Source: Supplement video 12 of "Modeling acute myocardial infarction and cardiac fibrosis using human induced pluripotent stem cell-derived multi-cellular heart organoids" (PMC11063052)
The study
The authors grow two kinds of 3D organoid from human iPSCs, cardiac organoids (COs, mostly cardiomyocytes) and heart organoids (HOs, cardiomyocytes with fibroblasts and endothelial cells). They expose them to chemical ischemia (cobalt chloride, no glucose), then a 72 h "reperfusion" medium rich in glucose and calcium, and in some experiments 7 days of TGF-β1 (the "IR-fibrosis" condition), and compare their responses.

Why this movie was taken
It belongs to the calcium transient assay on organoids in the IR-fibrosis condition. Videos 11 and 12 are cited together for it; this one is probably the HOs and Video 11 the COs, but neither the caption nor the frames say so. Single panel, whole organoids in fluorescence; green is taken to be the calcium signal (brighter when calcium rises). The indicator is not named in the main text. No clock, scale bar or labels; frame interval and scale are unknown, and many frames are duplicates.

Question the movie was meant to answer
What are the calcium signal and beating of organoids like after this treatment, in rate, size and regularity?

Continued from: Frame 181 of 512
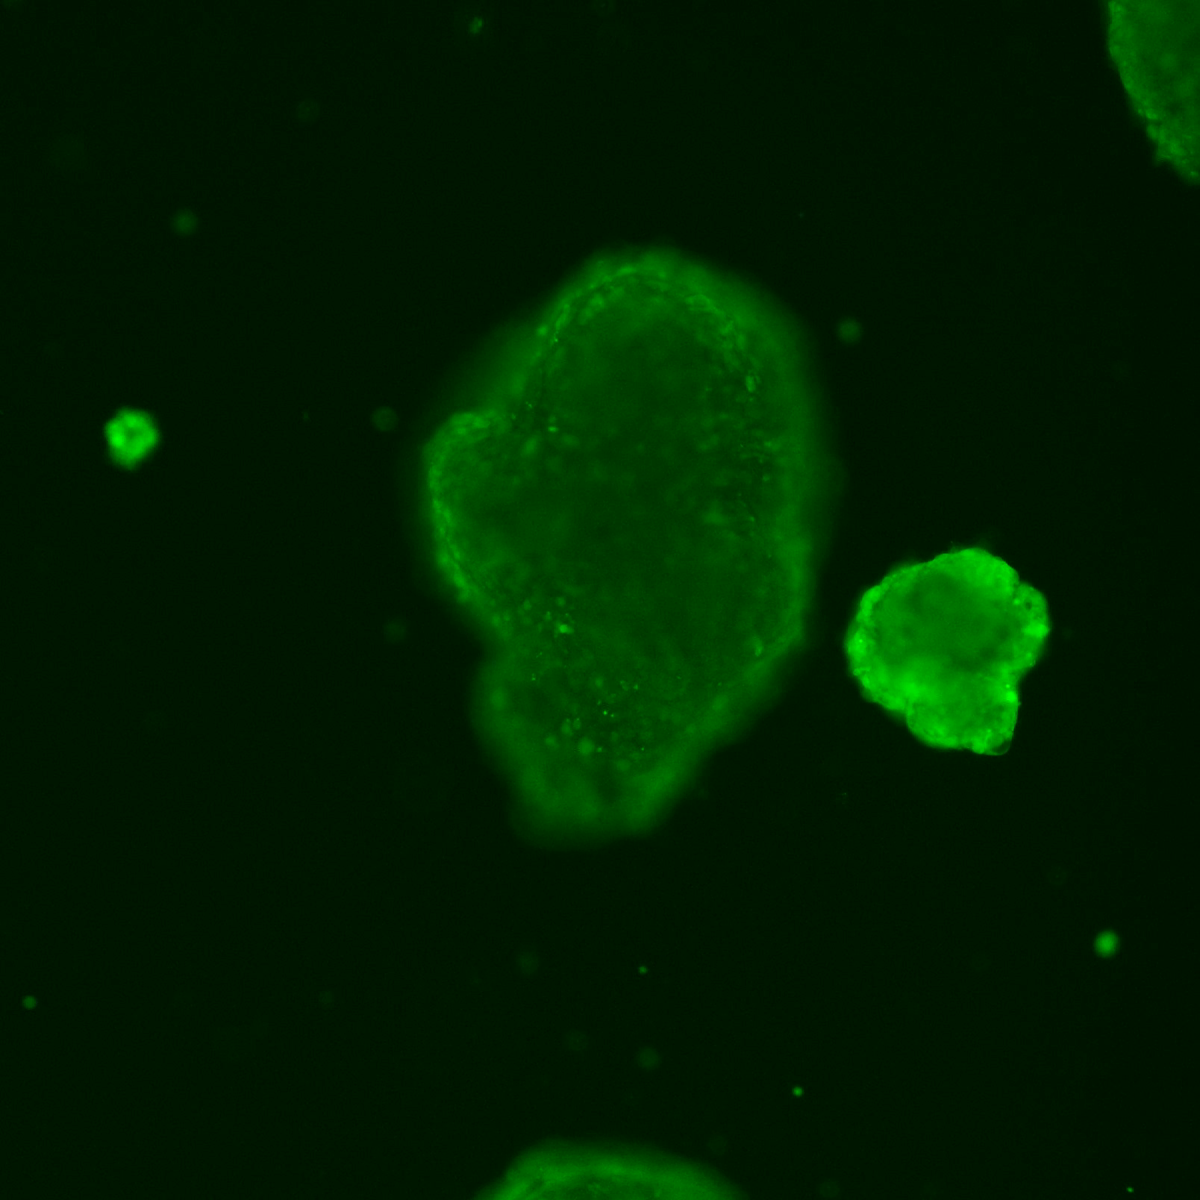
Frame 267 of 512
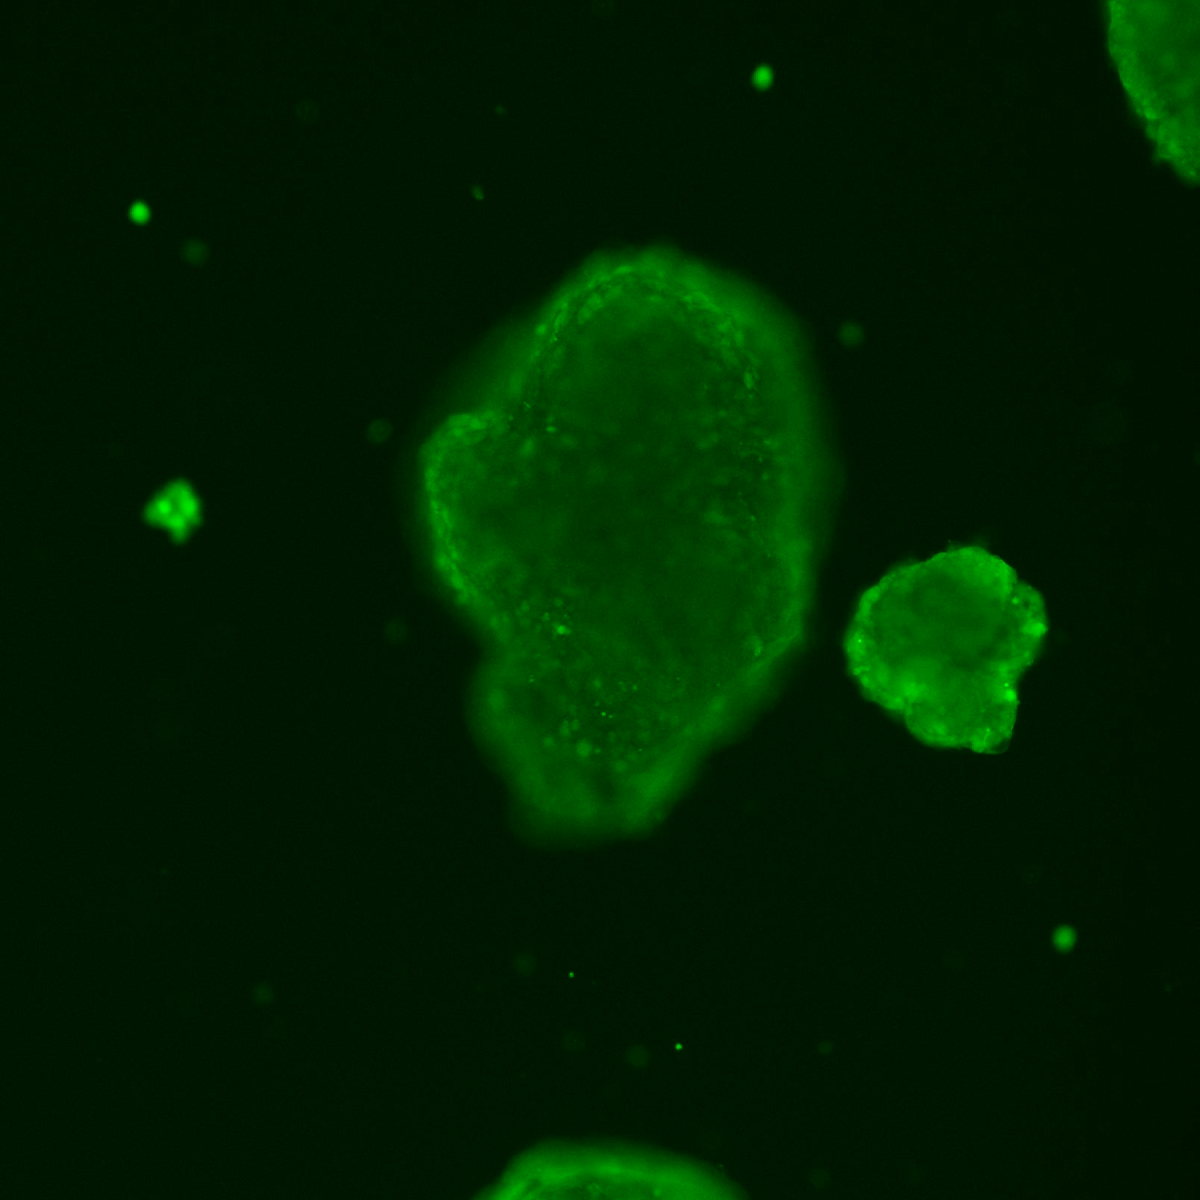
The large organoid is still releasing and clearing calcium after some 80 further frames. Its rim, lobes and interior are bright at frame 266, then fall sharply by 267, nearly to the level at frame 181. The low level after release again argues against progressive calcium overload. Peaks in this interval are lower than at the start, though still well above the trough. Uneven frame duplication means the one-step fall cannot be read as faster clearance.

The compact organoid is bright at 259 and 260 but much dimmer at 266 and 267, so it still cycles, and now roughly opposite to its neighbour. Between these times the pair passed through near-synchrony around frames 222 to 230, continuing the slow slip. Even when low it outshines the large one, supporting a standing component, from denser dye loading or higher resting calcium.

The large organoid's top and lobes are displaced outward at frame 266 and part-way back at 267, having been at rest at 259. Its contraction thus persists with this transient, at about the same size as earlier, although force is not measured.

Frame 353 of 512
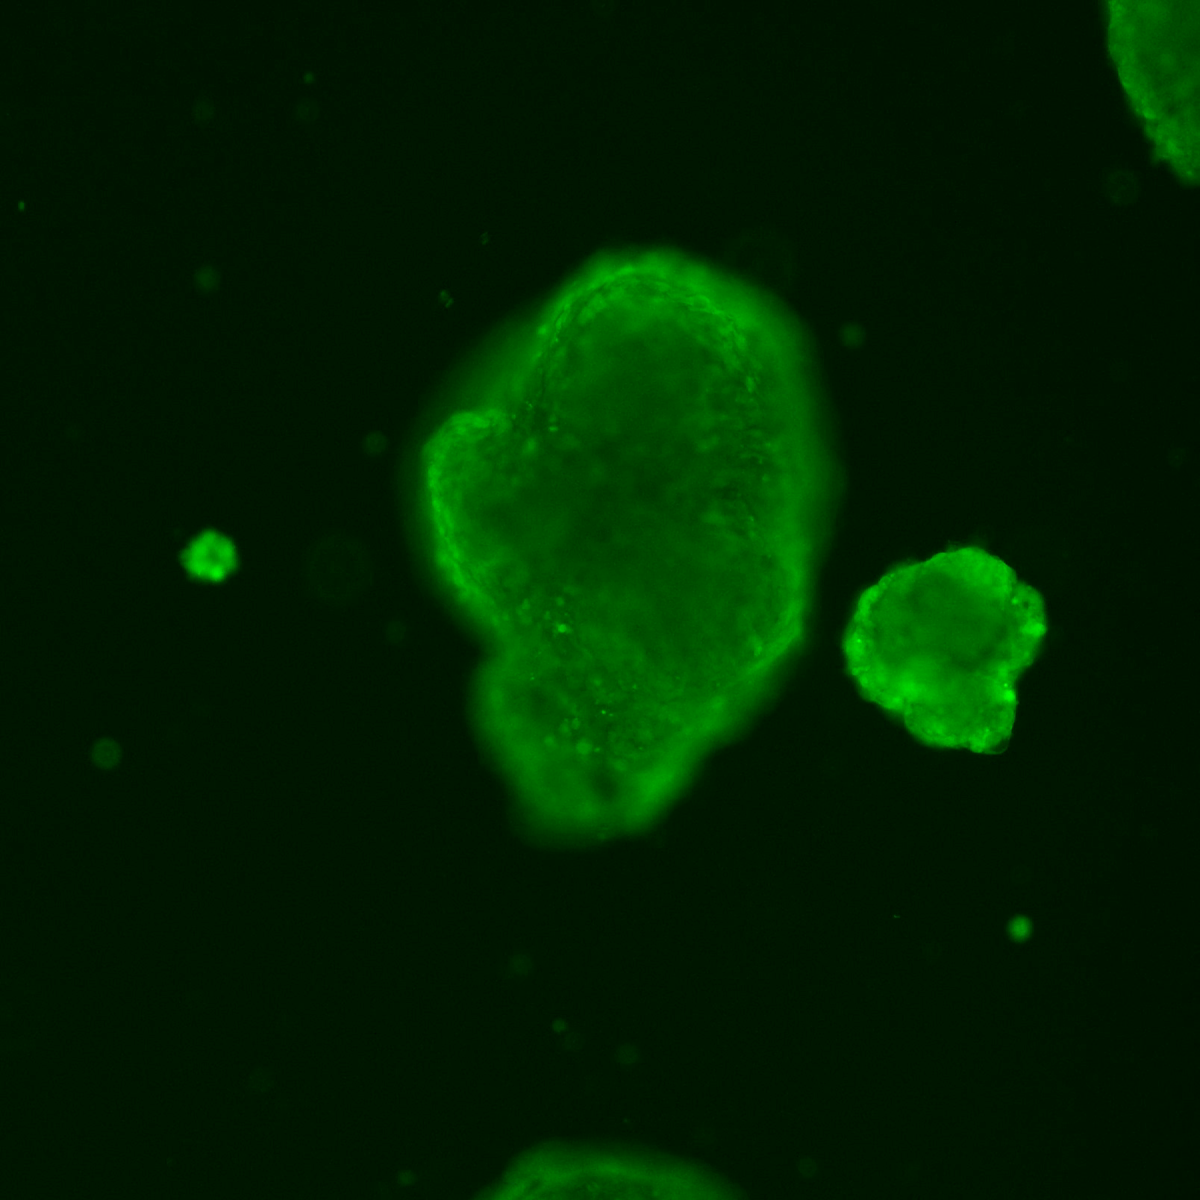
The large organoid is still cycling calcium strongly some 86 frames on. Its cells are low at frames 347 and 348, brighten together through rim, lobes and interior by 349, and remain high at 353. The trough stays low, so there is no progressive calcium overload. The sampled peak is lower than before, down about a tenth since frames 272 to 311 and more than a quarter since the first beats. Bleaching explains part of this, because the non-cycling cluster has also dimmed, and the few images per beat may miss the true top. The sustained high phase could mean slower clearance, but uneven frame duplication prevents that conclusion.

The compact organoid was opposite its neighbour from about 272 to 311 and now dims and brightens nearly in step, low around 347 and bright by 349. The cluster keeps its brightness over these beats, so lamp flicker is unlikely. The phase relation slips, as independent pacemakers with slightly different rates would produce.

The large organoid's outline has not yet moved at frames 349 to 353 because movement trails the upstroke; on the preceding beat its rim and lobes were fully displaced at 344. Contraction therefore continues beat after beat.

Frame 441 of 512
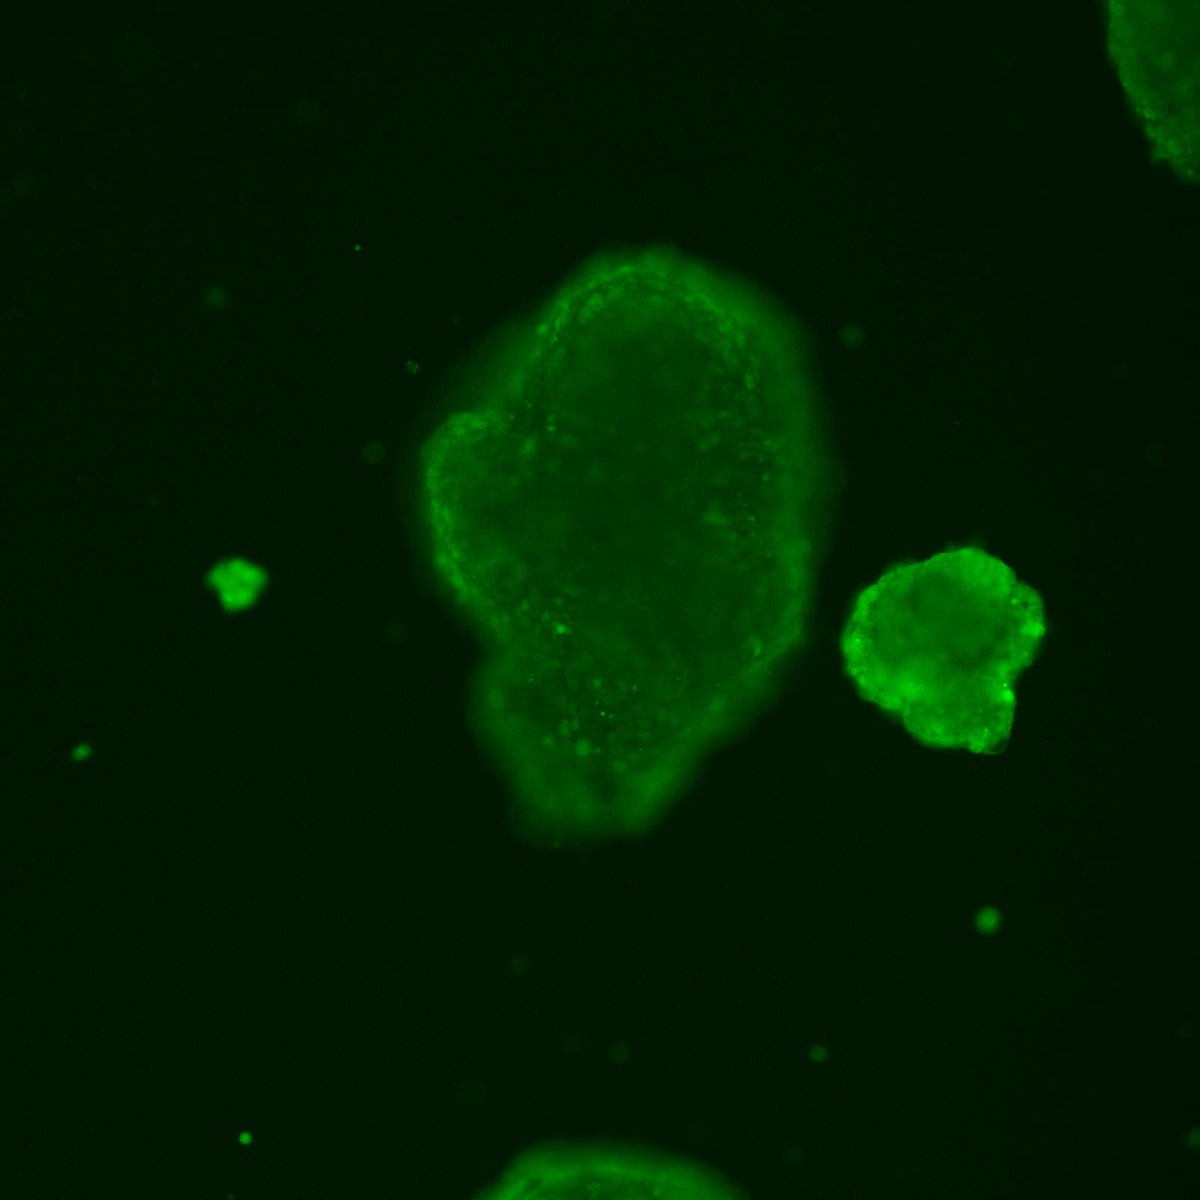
The large organoid still completes a full calcium cycle some 88 frames on. Its cells are low at frame 433, brighten through rim, lobes and interior by 435, peak around 437 to 438, and are low again by 440 and 441. The return to a low level suggests that SERCA and the exchanger still restore calcium between beats. Low to low takes about eight frames, slightly fewer than the nine of the first beats, so the rate has not slowed. Sampled peaks have drifted down a little further, but the images now fall on nearly the same three points of each beat, and would miss a brief maximum every time. The lower peak is therefore not proof of weaker release.

The compact organoid is again opposite, dim near 436 and bright by 440. Having been nearly in step around frame 350, the pair has slipped once more, which favours uncoupled pacemakers with slightly different rates.

The large organoid's bright spots persist through the cycle. Its rim and lobes move outward at 437 and back by 440, as in earlier beats, so both calcium cycling and contraction are preserved.

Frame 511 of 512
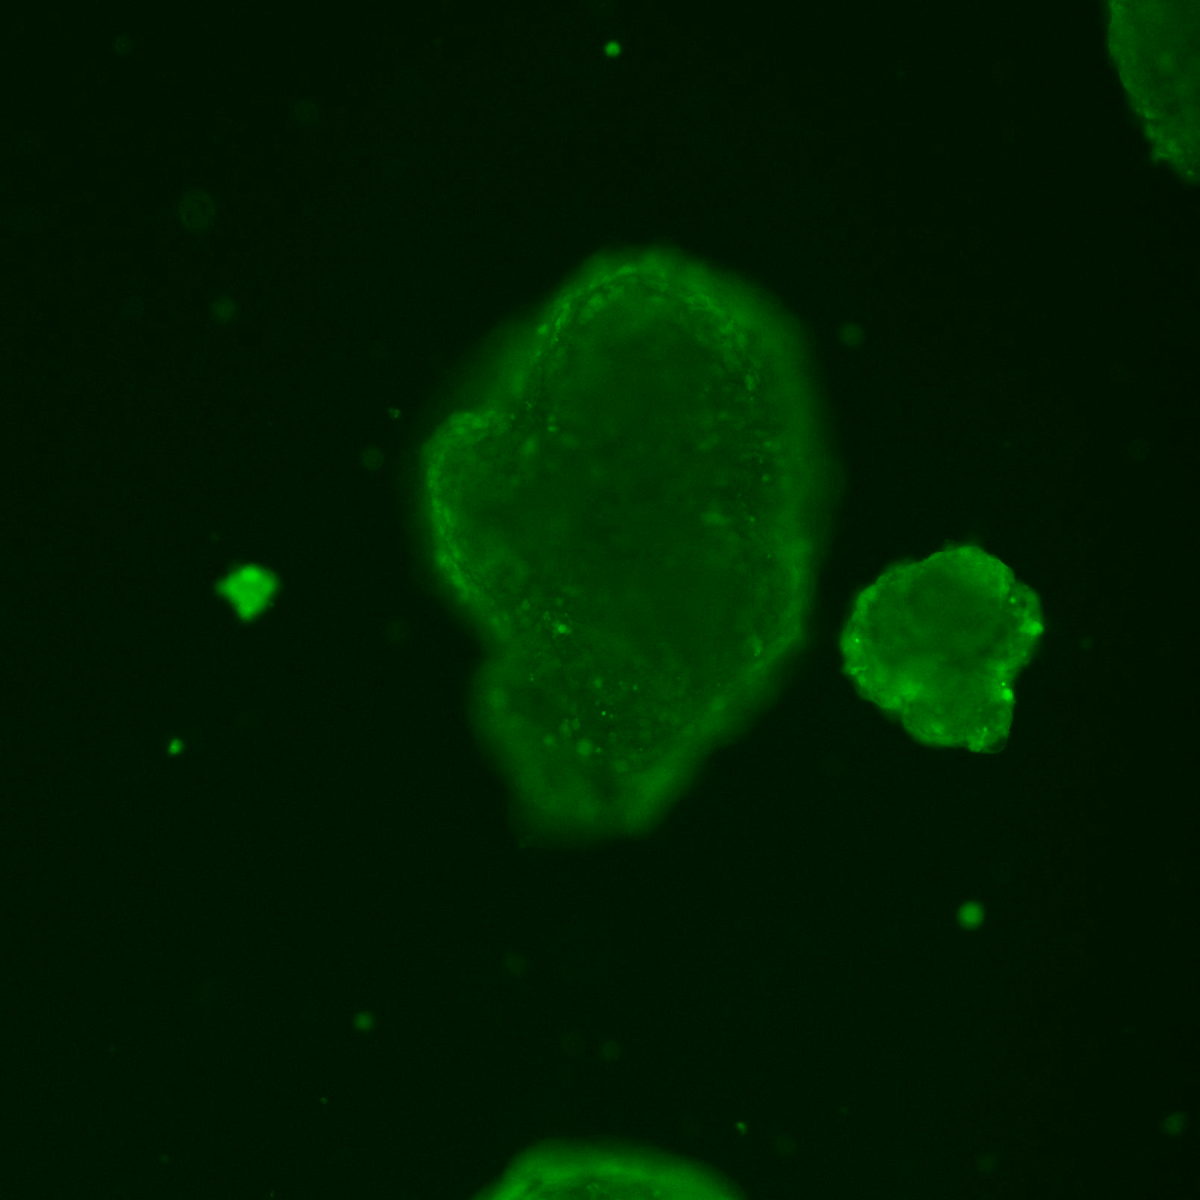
The large organoid ends the movie still beating. Its cells are low at frame 503, bright through rim, lobes and interior by 505, partly down at 508 and 509, and low again at 511. The quick rise and stepped fall fit rapid store release followed by slower clearance through SERCA and the exchanger, though sampling is uneven. Beats take about eight frames, against nine at the start. All four organoids have quickened by roughly a tenth, which points to something shared, such as warming medium or an uneven recording clock, rather than to one tissue's pacemaker. The trough is slightly below that at frame 441, so progressive calcium loading is not evident.

The compact organoid was opposite until about frame 451 and now rises and falls nearly in step with its neighbour, while the loose cluster stays steady, so this is not lamp flicker. The slip again supports separate pacemakers.

The large organoid's rim and lobes are at rest at 505, displaced at 508 and mostly back by 511, still trailing calcium. Calcium cycling and contraction both persist after this treatment, but beats per minute, force and any deficit relative to untreated organoids remain undetermined.

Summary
Each beating organoid works as a self-paced ball of coupled cardiomyocytes. Excitation presumably opens L-type channels, the sarcoplasmic reticulum releases calcium, and SERCA and the sodium-calcium exchanger clear it; these steps are known from other cardiomyocytes and were not measured here. The large organoid fires throughout the movie. Its rim, lobes and interior brighten together each time, with no clear wavefront, so its cells are probably well coupled. Laid over one another, its early beats rise quickly and fall slowly. Its low level drifts down by about a quarter, close to the fifth lost by the non-cycling loose cluster, so there is no sign of progressive calcium accumulation.

The large organoid also contracts. Its top and lobes swing outward by roughly 1% and return with every resolved beat, trailing calcium by about one image. The compact organoid cycles too, with far smaller movement, and stays the brighter, from denser dye or higher resting calcium. The pair slips repeatedly between opposite phase and near-synchrony, so they have separate pacemakers.

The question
The movie answers partly. Rate: early on, the large organoid beats about every nine recorded frames, the compact one every eight, and the two partly visible ones every 11 and 12. All four are roughly a tenth quicker by the end. Without a frame interval this cannot become beats per minute, and with only about three distinct images per beat a faster true rhythm is not fully excluded, though the quick-rise, slow-fall shape fits the stated rate. In Video 11, recorded with a similar repeat pattern, beats last roughly 16 or more frames and some organoids hardly cycle.

Size: the large organoid's sampled peak stands about 75% above its trough early, 67% around frames 270 to 313 and 46% at the end. Bleaching explains much of the raw dimming. The last drop may be real or may come from images that repeatedly miss the peak; the movement stays about as large. The compact organoid holds about 40% throughout.

Regularity: stretches without long repeated images show steady rhythm with no missed or extra beat evident, but repeated images hide beats, mainly after frame 173. Mechanical beating is shown; force is not. With no untreated organoid here, impairment by treatment cannot be judged, nor whether these are HOs.

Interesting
First, the two organoids are in step near frames 50, 138, 226, 355 and 490, and opposite in between. Steady pacemakers differing by about 10% predict one slip every 80 or so frames early on, as seen, so skipped beats are not needed. I am confident that the pacemakers are separate. The shared quickening could be warming or an uneven recording clock. Timestamped traces at controlled temperature would separate these, and ivabradine would test the pacemaker current.

Second, movement trails calcium, so the same calcium signal goes with a resting rim on the rise and a displaced rim on the fall. That lag argues against a brightness artefact and matches other iPSC-cardiomyocytes, where contraction starts after calcium begins to rise [PMC5754453]. I am confident of the beat, but unsure why the imaged plane spreads instead of shrinking; out-of-plane shortening or a small focus shift could do it. Side-view imaging, force measurement and collagen staining, with untreated controls, would test whether stiff matrix limits it.

Third, scattered spots in the large organoid and the loose cluster stay bright without cycling. They could be dying, calcium-loaded cells, non-cardiomyocytes or trapped dye. I am fairly sure they do not follow the beat, but unsure of their identity. A death dye, troponin and vimentin staining, and a ratiometric indicator would distinguish these.

